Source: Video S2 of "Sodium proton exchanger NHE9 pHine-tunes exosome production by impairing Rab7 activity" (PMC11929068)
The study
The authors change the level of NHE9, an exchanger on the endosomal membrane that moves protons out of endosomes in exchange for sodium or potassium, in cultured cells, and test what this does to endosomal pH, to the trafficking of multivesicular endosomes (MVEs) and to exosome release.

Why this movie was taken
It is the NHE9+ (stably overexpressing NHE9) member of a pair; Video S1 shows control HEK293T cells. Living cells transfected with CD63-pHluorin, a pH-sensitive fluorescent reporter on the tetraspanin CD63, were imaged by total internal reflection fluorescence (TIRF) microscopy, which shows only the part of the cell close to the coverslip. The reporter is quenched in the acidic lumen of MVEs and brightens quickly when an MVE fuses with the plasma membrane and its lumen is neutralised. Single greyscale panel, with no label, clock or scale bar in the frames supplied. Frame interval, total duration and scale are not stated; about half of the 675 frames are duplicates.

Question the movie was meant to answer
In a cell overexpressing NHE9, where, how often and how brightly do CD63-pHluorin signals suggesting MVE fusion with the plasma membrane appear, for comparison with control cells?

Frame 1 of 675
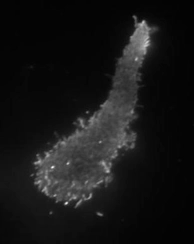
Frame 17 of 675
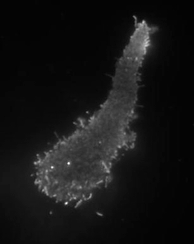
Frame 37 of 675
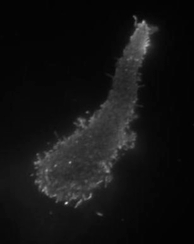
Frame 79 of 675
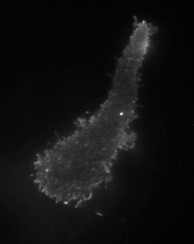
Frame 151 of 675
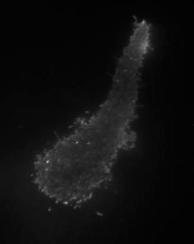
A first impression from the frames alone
The visible, probably less acidic compartments are not the ones seen to fuse. Seen: the strongest flashes (79, 273, 413) start where no distinct punctum was visible one sampled frame earlier. The long-lived spots that were visible beforehand (broad-end pair, mid-body pair, arm spots) drift, stretch or fade, and the notes record no convincing flash from any of them. Established: pHluorin is quenched at acidic pH, so a visible spot before fusion implies a less acidic lumen or an already exposed reporter. Inference: there may be two CD63 pools near the membrane, an acidic fusion-ready one and a partly de-acidified one that visits or docks without fusing. If so, extra NHE9 would not raise fusion simply by making the same MVE less acidic just before it fuses. It could act earlier, on trafficking or sorting, or on another pool. This bears on the mechanism and not only on the event count.

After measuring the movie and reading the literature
Flashes start from dark; steady spots rarely flash
In one cell making extra NHE9, 30 of 31 sudden flashes that suggest vesicle fusion began where no bright spot had been, and 102 of 103 tracked long-lived bright spots gave no convincing flash, but a pH-quenched reporter makes that pattern likely anyway, so it does not show that bright compartments cannot fuse.

The decisive test, lumenal pH of individual compartments, cannot be run on this single-colour movie. What can be tested is whether flashes start from dark and whether visible spots later flash.

When an MVE fuses, its acid-quenched CD63-pHluorin is neutralised and flashes. In the one NHE9+ cell I found 31 one-step flashes. Thirty began at places with no bright pre-signal; the clearest rise from about 1 SD to 55 (frame 273), 37 (79) and 31 (489). The exception, frame 413, sits on a bright fold of the cell edge. A few weaker ones ramp or have signal nearby. Of 103 long-lived spots, 102 gave no convincing flash; the other is that edge track. The control cell agrees: 3 of 3 onsets from dark, 0 of 17 residents flashing.

The limits matter. Artificial threefold steps on residents were always found, but only 63% of twofold and 8% of 1.5-fold ones, so fusion of a near-neutral compartment could pass unseen. Flashes do not avoid bright places beyond chance: 1 of 31 coincided against 2.8 expected, and 0 lay on tracked spots against 1.6 expected.

The residents are mixed. Seventy-four of 103 stay put and 15 move. The broad-end pair brightens slowly and comes together. I had thought many might be leftovers of flashes, as after one control flash, but in the NHE9+ cell only 3 of 30 flashes left lasting signal and 1 of 67 new residents began with a step. That speaks against this for spots arising during the movie.

One point favours the reader. The paper's model gives NHE9+ MVEs pH 6.52, which by my calculation should allow only about a threefold rise; the largest flashes rise far more. Those MVEs may be unusually acidic, or simply have arrived between frames.

Two pools are therefore neither shown nor excluded. The optical basis is known: Verweij and colleagues put 70-90% of this reporter in acidic vesicles and warn of surface and neutral-vesicle signal, and a dual-colour reporter exists. That NHE9 acts before the last step is already the paper's model.

A caution: the spots boxed and arrowed in Fig. 6C as fusion resemble residents near frame 155; 0 of 7 candidates passed my step rule around then, one being borderline. This visual match questions the illustration, not the counts.

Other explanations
1. Two CD63 pools, acidic fusion-ready and de-acidified non-fusing (about 12%). For: mobile spots (the pair, the early spot) come and go without a flash; no rise of about 3x in 102 of 103 residents; large flashes look more acidic than the paper's average MVE pH (inference). Against: sub-2x fusion is undetectable; avoidance of bright places is not beyond chance (1 vs 2.8, and 0 vs 1.6 expected); most residents are static; no second tag.
2. Resident spots are all already-released exosomes left by flashes (about 8%). For: many static; one control flash stays as a spot to about frame 169; tethering is known. Against: in the NHE9+ movie only 3 of 30 flashes leave signal >5 SD (2 of them new), and only 1 of 67 residents first tracked after the opening frames began with a step; some move. Residents present at frame 1 cannot be tested.
3. Detector, bleaching or duplicate-frame artefact (about 3%). Against: injection control, normalised traces, decays over several frames, no identical kept neighbours.

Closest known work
Nearest: PMC5839777 (Verweij 2018, opened). Same reporter and TIRF; 70-90% of reporter in acidic vesicles revealed by NH4Cl; bursts shown to be MVB fusion by CLEM; warns of surface and limiting-membrane CD63, tethered vesicles and neutral vesicles near the membrane. Left over here: following visible spots for later flashes, in one NHE9+ and one control cell; a small descriptive addition.
PMC7190671 (Sung 2020, opened): pHluo_M153R-CD63-mScarlet tracks MVBs before fusion and acidification after uptake; the kind of dual-tag test needed. HT1080, no NHE9.
PMC8919340 (opened in passages): less acidic MVBs are sorted for secretion; no visible-spot tracking in the passages read.
PMC5033606 (Edgar 2016, abstract only): V-ATPase inactivation raises exosome output and exosomes stay clustered on the surface.
PMC10613218 (opened): no pHluorin or acidity passage matched.
PMC11929068 (source, opened).

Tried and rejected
Looser detector (129 candidates): double-counts and keeps blips and edge motion; replaced by 31 events. The resident track holding the 413 flash was set aside as edge fold by eye; counted as a resident it is 1 of 103. Residents as flash remnants within the movie: tested and not supported in the NHE9+ cell (3 of 30 residues, 1 of 67 births). Fading rate as pH readout: not decisive. Closeness of flashes to spots: not different from chance. Flash-rate comparison between movies not pursued: frame interval unknown, second bright cell in the control. Numerical registration of Fig. 6C not done: image not available to scripts. Searches found no direct report of neutral non-fusing MVEs; limited evidence.

